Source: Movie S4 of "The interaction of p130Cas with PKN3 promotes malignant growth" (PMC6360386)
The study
The authors examine how p130Cas and PKN3 relate to each other in mouse embryonic fibroblasts (MEFs) and cancer cells, and test what they do in cell growth, migration and invasion.

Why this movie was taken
It is part of a 3D cell-zone exclusion assay. A cell monolayer on a collagen gel is scratched, then covered with a second collagen layer, so cells entering the cell-free zone move within collagen but stay near one focal plane. The cells are p130Cas−/− MEFs re-expressing p130Cas, with doxycycline (Dox)-inducible mCherry-PKN3. Left panel: − DOX (not induced); right panel: + DOX (induced from the day before). Greyscale transmitted-light images; no fluorescence is shown. The methods give one frame every 5 min for 18 h, starting 2 h after the scratch; the file has 251 frames, so its exact time span is unsure. No clock or scale bar is visible.

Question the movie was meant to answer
How do these cells move into the collagen, and does inducing PKN3 make any difference?

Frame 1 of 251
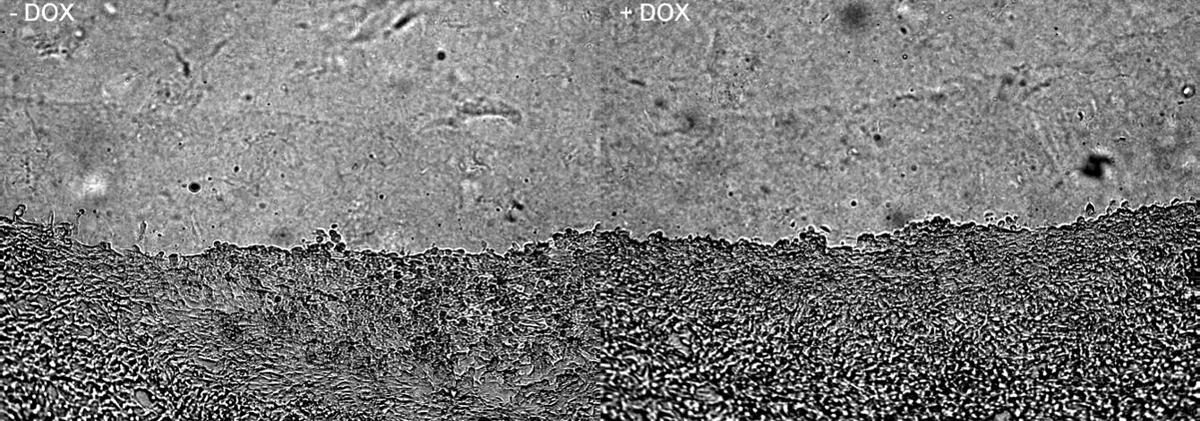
These mouse fibroblasts are packed in a sheet between two collagen layers, and the scratch has given the front row free matrix to enter. Fibroblasts in collagen usually move as mesenchymal cells: they push out an actin-rich protrusion, grip fibrils through integrins, pull the body forward by actomyosin contraction, and squeeze through or cleave the mesh. p130Cas, restored here in knockout cells, sits at integrin adhesions, where Src phosphorylates it; this recruits Crk and DOCK180 and activates Rac. PKN3 is a Rho-family effector kinase linked in other work to PI3K signalling and invasion. Dox switches on extra PKN3 in one population, so the comparison asks whether more of this kinase changes how many cells invade, how fast, or in what shape.

At the start, both populations are still confined behind the scratch. Their margins are sharp and lined with small rounded cells or blebs, probably still recovering from scraping, and only a few short spikes project from the uninduced edge. An elongated shape in the uninduced gap may be a stray cell left by the scratch. Although PKN3 induction began the day before, the two fronts look broadly alike, so any difference in invasion has yet to appear. The kinase itself is not visible here.

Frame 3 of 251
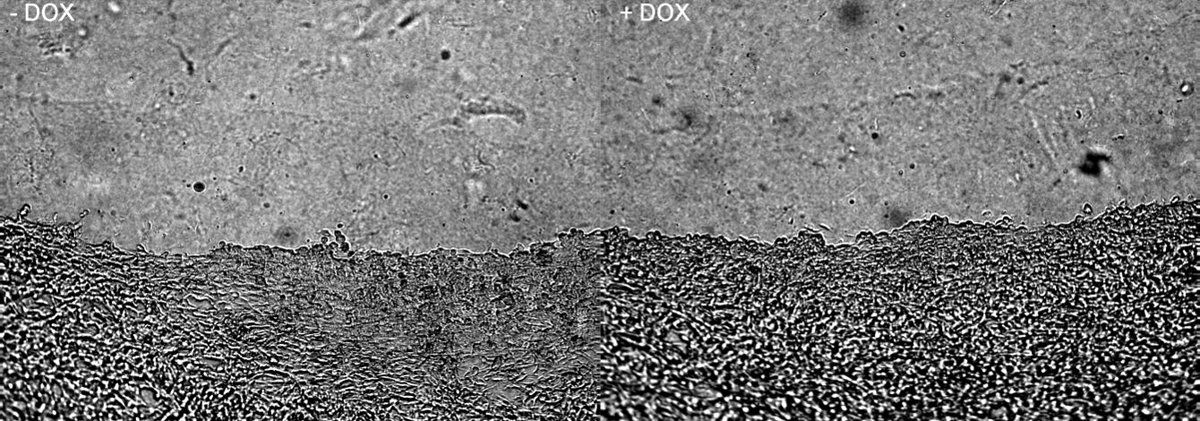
Neither population has started to invade yet. Both fronts hold the same outline, and the small rounded cells or blebs along them stay in place, including the cluster at the uninduced margin and the peaked cell at the induced one. At the stated frame rate this interval is about 10 minutes. Fibroblasts in collagen typically advance only some tens of micrometres per hour at most, so a still front is expected while cells probably build integrin grips on the newly added matrix.

The cobbled patch behind the uninduced edge now looks flatter and more streaked, but contrast changes across both sheets at once, so a focus shift explains this better than cells spreading. The short spikes on that edge show no sustained growth.

The elongated shape in the uninduced gap keeps its form and shows no crawling of its own, so it may be a resting cell or just a remnant. No effect of PKN3 induction can be read yet.

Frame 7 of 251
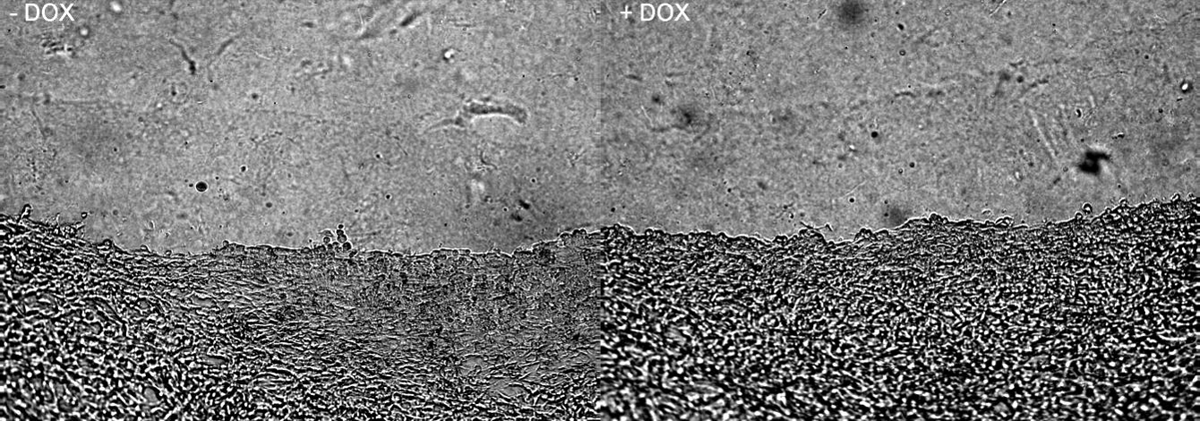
Both populations are still held behind the scratch: over roughly 20 more minutes at the stated rate, no cell leaves either sheet and neither margin gains measurable ground. What activity there is stays local. Small rounded bodies in the cluster on the uninduced margin shift slightly against each other, and short spikes along both edges alter a little without lengthening into lasting protrusions. This would fit front cells blebbing or probing the collagen, where adhesions that fail to hold let the membrane fall back, but the changes are close to the limit of what these images resolve.

Texture changes inside both sheets again follow contrast and focus, so they do not show cells rearranging. The elongated shape in the uninduced gap stays in place with the same outline, which makes an actively crawling cell less likely.

With induced and uninduced fronts equally static, extra PKN3 has not triggered an immediate burst of invasion; whether it alters later movement remains open.

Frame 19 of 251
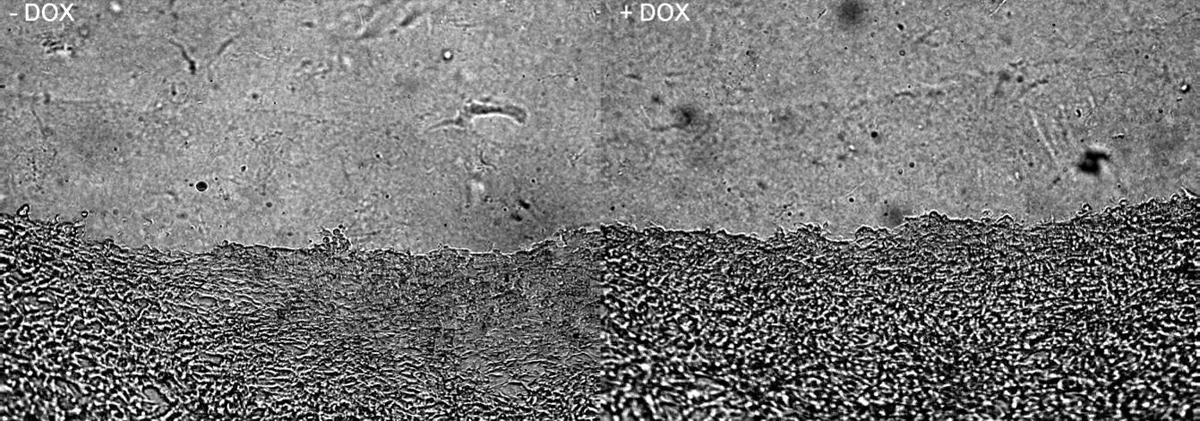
Front-row cells in both populations are starting to loosen the scraped margin and probe the collagen, though neither sheet has clearly gained ground after about another hour at the stated rate. On the induced side, the fairly smooth rim around the low bulge becomes ragged: small projections at its crest change shape from frame to frame, and in the later frames a short spike also appears farther along that edge. In the uninduced cluster, separate round bodies give way to a lower, more jagged group, as if rounded cells were flattening and gripping matrix.

This is probably actin-driven protrusion with new integrin adhesions, where p130Cas would signal to Rac, but traction is not yet moving cell bodies forward. No cell has detached from either sheet. Because the uninduced edge roughens too, this early probing does not need induced PKN3, and a difference between the populations still cannot be judged.

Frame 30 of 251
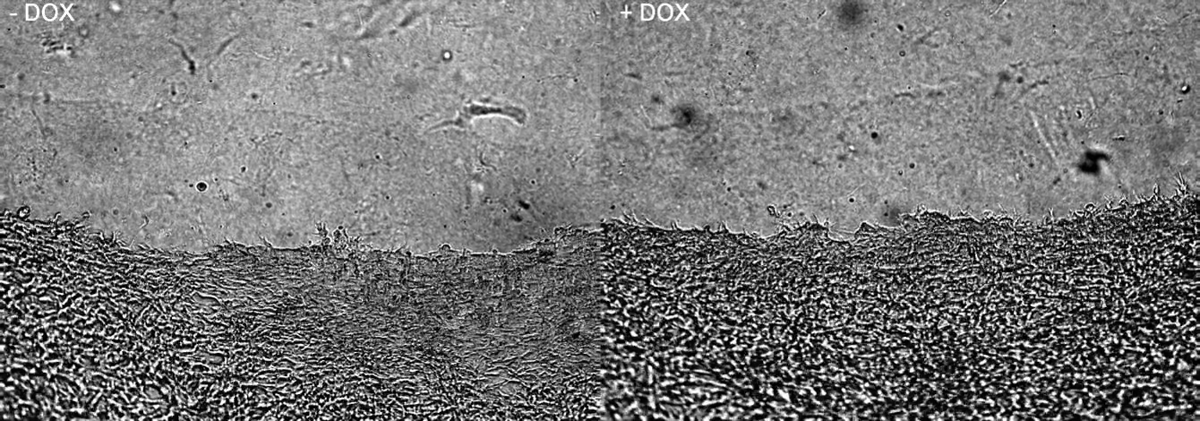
Front-row cells in both populations have moved from probing to lasting protrusion: over roughly 55 minutes at the stated rate, slender spikes grow out of each margin and many persist, pointing into the collagen. In the uninduced sheet they rise from the old cluster and the flank of the edge; in the induced sheet they fan out at several places. Their persistence suggests that integrin adhesions now hold the fibrils long enough for actin polymerisation to extend the tips, where p130Cas signalling to Rac could contribute.

One induced cell goes further. Beside the dip in the margin, a spike lengthens, thickens at its tip, and by the end a small body lies ahead of the sheet with little visible connection. This may be the first cell pulling free, but a swollen protrusion tip or shed fragment is also possible.

Most of both fronts has barely advanced. Induced spikes look somewhat more numerous, but one possible leader is too little to credit to PKN3.

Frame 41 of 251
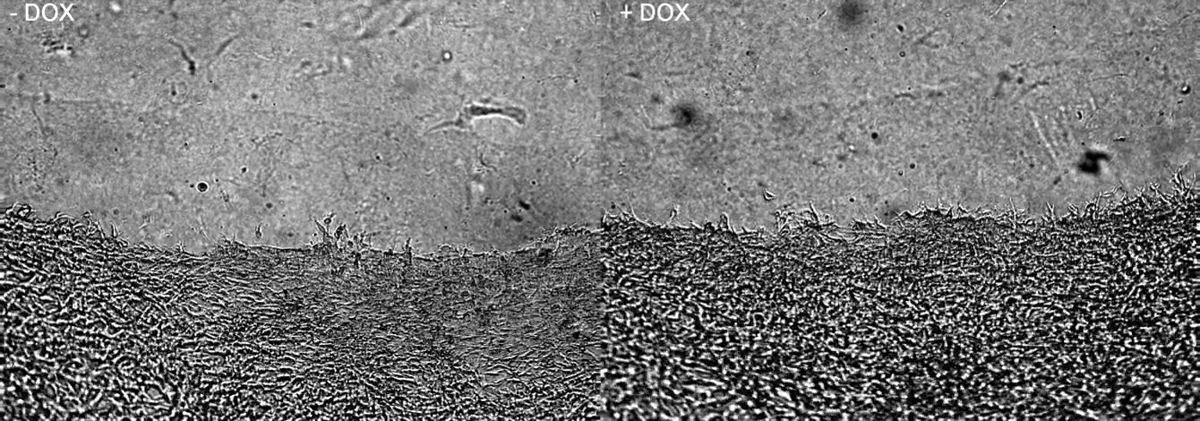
Front-row cells on both sides are now building branched, elongated extensions into the collagen, and the first small bodies pull free, while the sheets behind them barely advance over about 55 minutes at the stated rate. Along the rising part of the induced margin, short spikes lengthen, fork and lean across each other. Some keep their position while their tips change shape, as expected if the cells anchor a protrusion base and test several fibrils, with Rac-driven actin growth and Rho-driven contraction probably balancing at each tip. These long, thin shapes favour mesenchymal over rounded, blebbing entry.

The small body ahead of the induced dip becomes clearly free of the sheet and moves about one more body length into the gel in the first half of the interval, then pauses and turns angular, which favours a motile cell over a shed fragment.

Uninduced cells do the same almost as soon: beside the old cluster, a spike lifts off the edge about halfway through and stands free with two short arms, and a body begins to rise from the cluster's tip. Long stretches of their edge still stay smooth, so induction looks associated with more widespread protrusion rather than with the very first escape. Behind this edge, a patch of rounded cells starts to draw out parallel to the margin, probably as they re-spread.

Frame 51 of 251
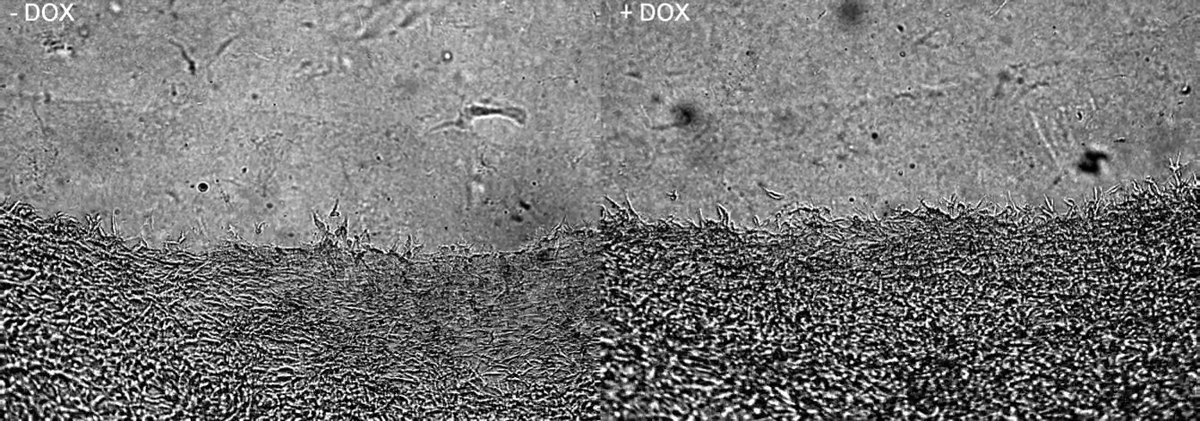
Front-row cells are turning their protrusions into whole-cell entry in places, more widely on the induced side, while both sheets behind them stay nearly put over about 50 minutes at the stated rate. On the high end of the induced margin, a cell takes on a star shape early in the interval and holds several arms out ahead of its neighbours. Along the slope, spikes become longer and stand farther apart, yet their bases hardly move. Cells are probably gripping fibrils in several directions before one arm wins and contraction pulls the body and nucleus, often the slowest part to pass through a collagen mesh.

The free body beyond the induced dip draws out into a spindle with a thin process, so it is a living, polarising cell, though it gains no further ground.

Uninduced cells enter too: a small body leaves the tip of the old cluster early and stays ahead of it, the two-armed cell beside the cluster keeps its position, and pointed processes appear at a few new sites. Escape as single cells therefore does not require induced PKN3. Protrusions remain denser with induction, but the fronts have not separated in distance.

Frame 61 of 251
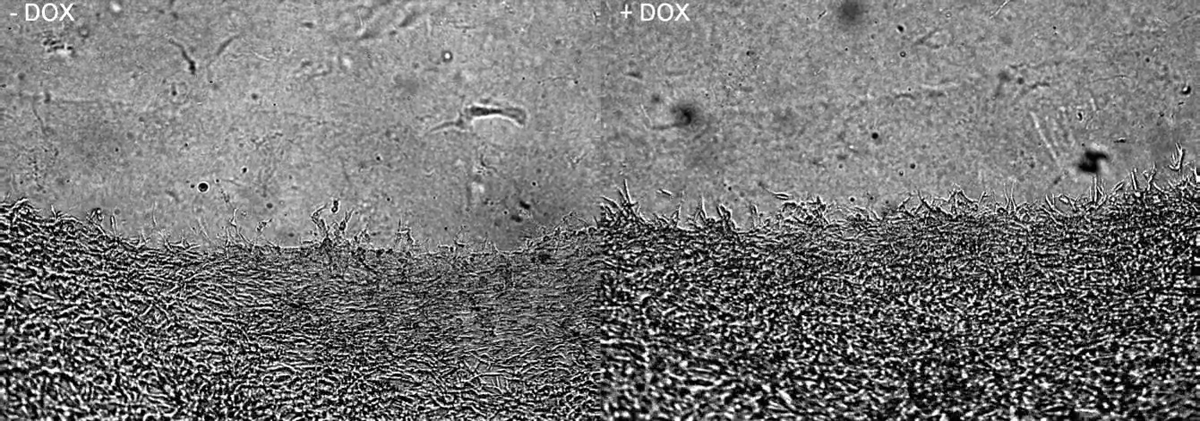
Front-row cells with induced PKN3 are committing to fewer, longer arms, and some are beginning to bring their bodies forward over about 50 minutes at the stated rate. At the high end of that margin, the star-shaped cell gives up its spread of arms for a forked front on a narrow stem and sits slightly farther into the collagen. Lower on the slope, one process grows early into a tall, straight spike and then holds, while neighbours lengthen and lean apart. Probably the best-anchored arms keep their Rac-driven actin growth, and actomyosin contraction withdraws the others and loads the cell body.

The spindle that came free beyond the induced dip slides along the edge toward the low bulge at constant depth, so breaking away early is not the same as invading: a free cell may follow fibrils that run parallel to the margin.

Uninduced cells use the same elongated mode: the old cluster holds tall, branching processes that rearrange, and its detached body stays ahead while becoming compact. A few spikes stand elsewhere, but long stretches remain smooth. Induced cells now enter along more of their front, and cells cover several times more gel ahead of their margin. This is consistent with a PKN3 effect, though starting edge differences could contribute.

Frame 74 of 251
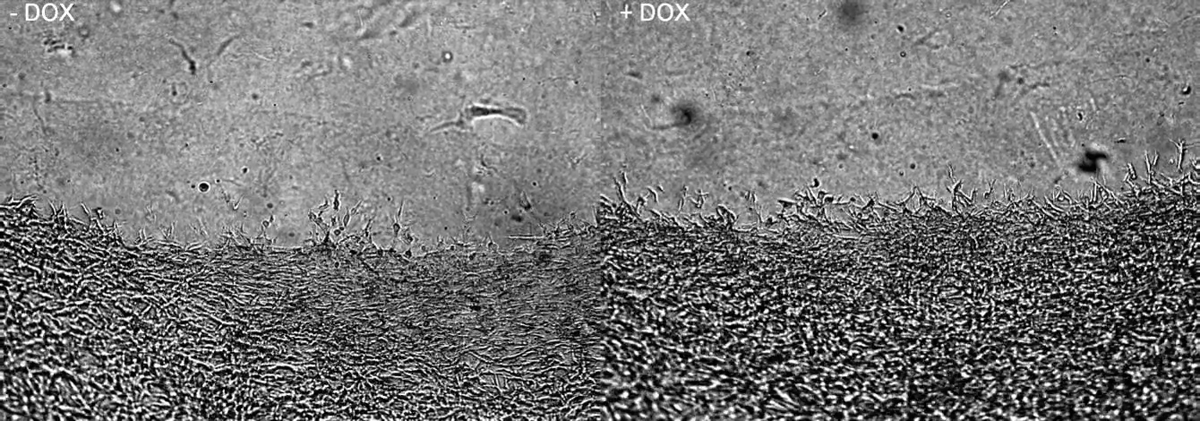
Front-row cells with induced PKN3 are now bringing whole bodies into the collagen, so the sheet's edge is loosening into a shallow band of separate, spindle-shaped cells over about 65 minutes at the stated rate. At the high end of that margin, forked arms give way by the end to thicker rods that lean into the gel with little visible connection behind. Near the dip, elongated bodies also stand apart with matrix between them. At the low bulge, a compact body rises from the crest and moves ahead of it, while the early free spindle meets the bulge's other cells and can no longer be told apart from them. Probably contraction is drawing the rear and nucleus up behind anchored arms, while fibroblast contacts are weak enough to let neighbours part.

Uninduced cells enter the same way but more sparsely: the old cluster's processes grow taller and more branched, and short spikes appear at further sites along the formerly smooth edge. On one flank, a cell partly hidden by debris begins to emerge well ahead of the margin. Induction therefore seems to change how many cells enter more than their mode, although the uneven starting edges still limit that reading.

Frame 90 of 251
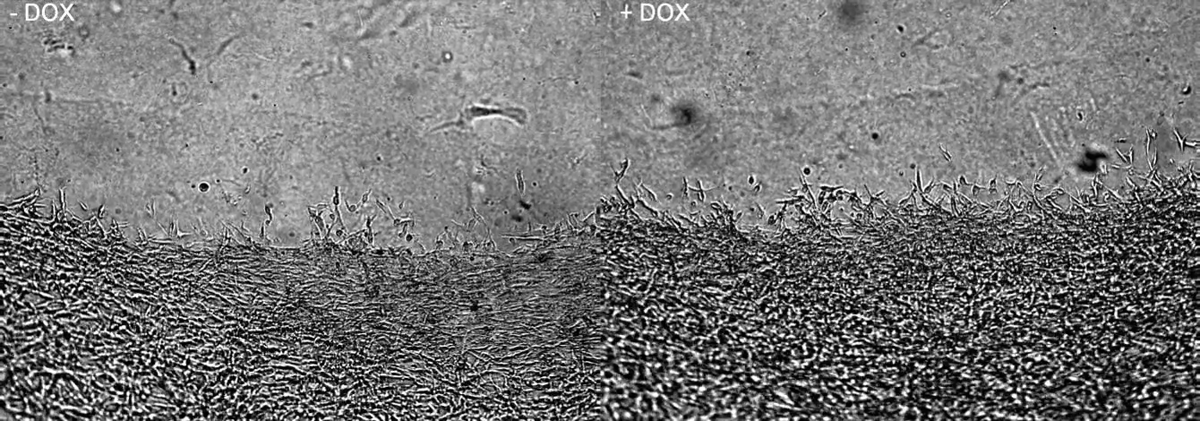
Front-row cells with induced PKN3 are now separating from the sheet as individuals, and the invading band deepens over about 80 minutes at the stated rate. At the high end of that margin, several rods that leaned out of the edge now lie in collagen beyond it, with clear matrix behind some. Farther along, the tip of a tall process comes away early as a slim spindle and settles well ahead of its neighbours, and nearby another process thickens into a tall spike on a splayed base, consistent with a cell body being drawn up behind an anchored arm. Around the low bulge, leading cells stretch sideways as well as forward and form an arch over a widening cell-free pocket. They probably pull on shared fibrils while their rears let go.

Two small bodies ahead of this front also move outward, one slowing near the end; their compact shape leaves cell or fragment open.

Uninduced cells invade too: on one flank, the emerging cell becomes a clear spindle and advances until it lies about as far ahead of its margin as the farthest induced cells. The old cluster stays branched. What differs is number rather than the reach of the single best cell: induced cells cover roughly three to five times more gel. This supports a PKN3 effect on the extent of entry, with uneven starting edges still a caveat.

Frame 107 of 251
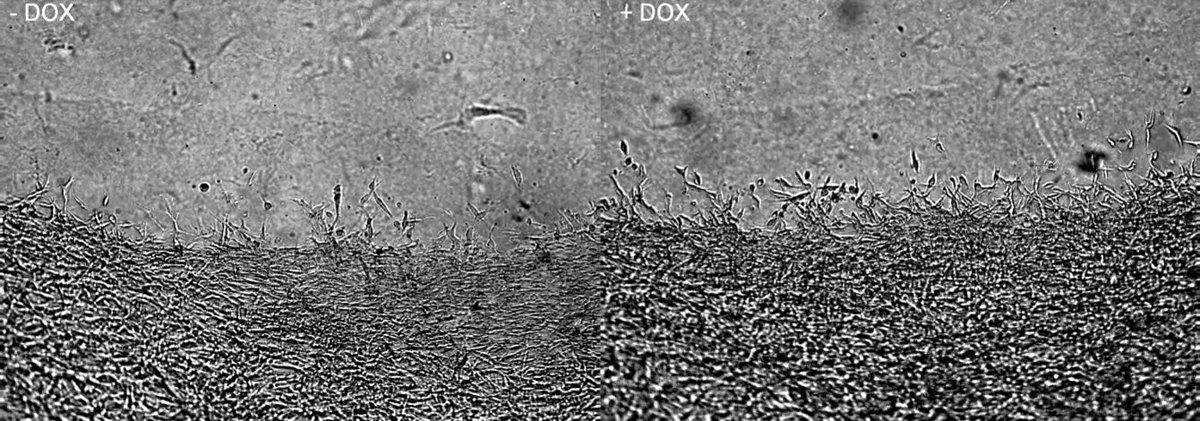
Cells with induced PKN3 are completing the shift from anchored protrusion to whole-cell movement, over roughly 85 minutes at the stated rate. At the high end of their margin, the forked leaders become compact, thick-bodied cells farther into the collagen, and the tall spike farther along resolves into a spindle-shaped cell with clear matrix behind it. Probably the nucleus and rear have been pulled through the mesh as trailing adhesions released. Around the low bulge, the arch opens into a fan of separate rods, and a crossed pair near the dip stretches out, one long arm reaching back toward the sheet.

One compact body ahead of this front elongates, then shortens again, which favours a living cell over a shed fragment.

Uninduced cells are narrowing the qualitative gap: thick spindles now stand out in the old cluster, and more spikes line the formerly smooth edge. Separated invaders still look more numerous with induction, consistent with earlier or more frequent entry by the same elongated mode, but the uneven starting edges still limit attribution to PKN3.

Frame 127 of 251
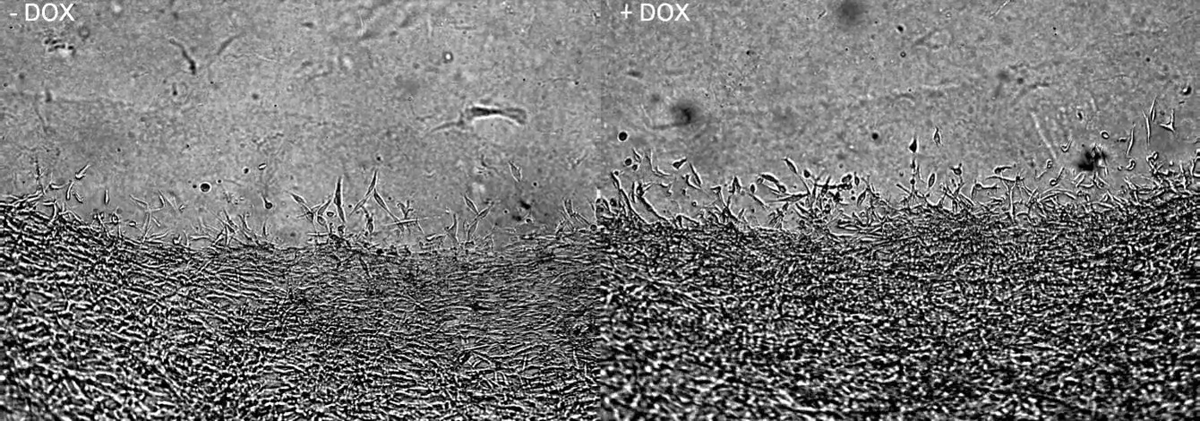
Cells with induced PKN3 keep moving as individuals, but unevenly: over about 100 minutes at the stated rate, some leaders advance while others stretch, turn or stall. At the high end of their margin, a leader lengthens into a tall spindle. Nearer the middle, a cell draws out a long stem whose front spreads sideways, and neighbours bend into an arch. Probably these cells steer along collagen fibrils while poorly releasing rears limit their speed. The tall spindle farther along shifts only slightly outward.

The compact leader beyond the low end rounds up early and then barely moves. Mitotic rounding, lost adhesion or death could each explain this; no division is visible.

Uninduced cells also progress: the old cluster's spindles thicken and lengthen, and a few rods now stand free at the opposite flank. This strengthens the view that mesenchymal entry does not need induced PKN3. The induced invading band remains denser and more dispersed, but the difference is one of degree.

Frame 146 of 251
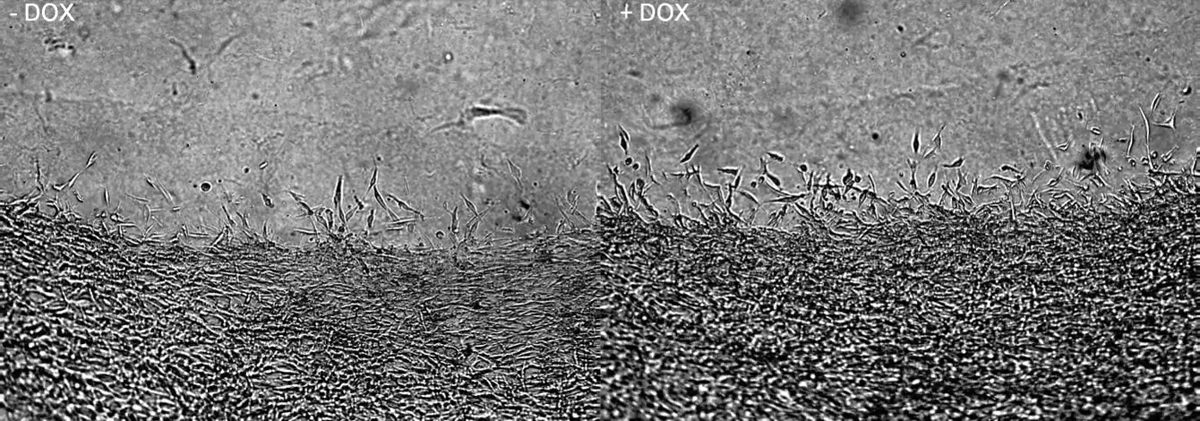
Cells with induced PKN3 keep deepening their invading band by repeatedly reshaping, anchoring and pulling, rather than by a steady march, over about 95 minutes at the stated rate. The compact leader beyond the low end stays round for about the first half, then re-elongates into a spindle pointing into the gel. This argues against death; temporary loss of adhesion or a mitotic rounding remain possible, with no division resolved. A neighbour also stretches and moves outward. Nearer the sheet, one cell lengthens a stem while its front broadens sideways into a hook, probably because new adhesions grip crossing fibrils before the rear releases. Beside the tall spindle, the slim cell that already lay farther out lengthens again toward the gel. At the high end, one slim spindle draws ahead of its neighbours, and another leader splays into a multi-armed shape, as if choosing a new direction.

Uninduced cells change less in the old cluster, where spindles mostly hold position, but on the far flank the front of a long rod moves outward as a separate spindle, joined to a second cell behind it only by a thin strand. The induced front still looks more dispersed, which fits PKN3 promoting entry through this same elongated mode, though the uneven starting edges remain a caveat.

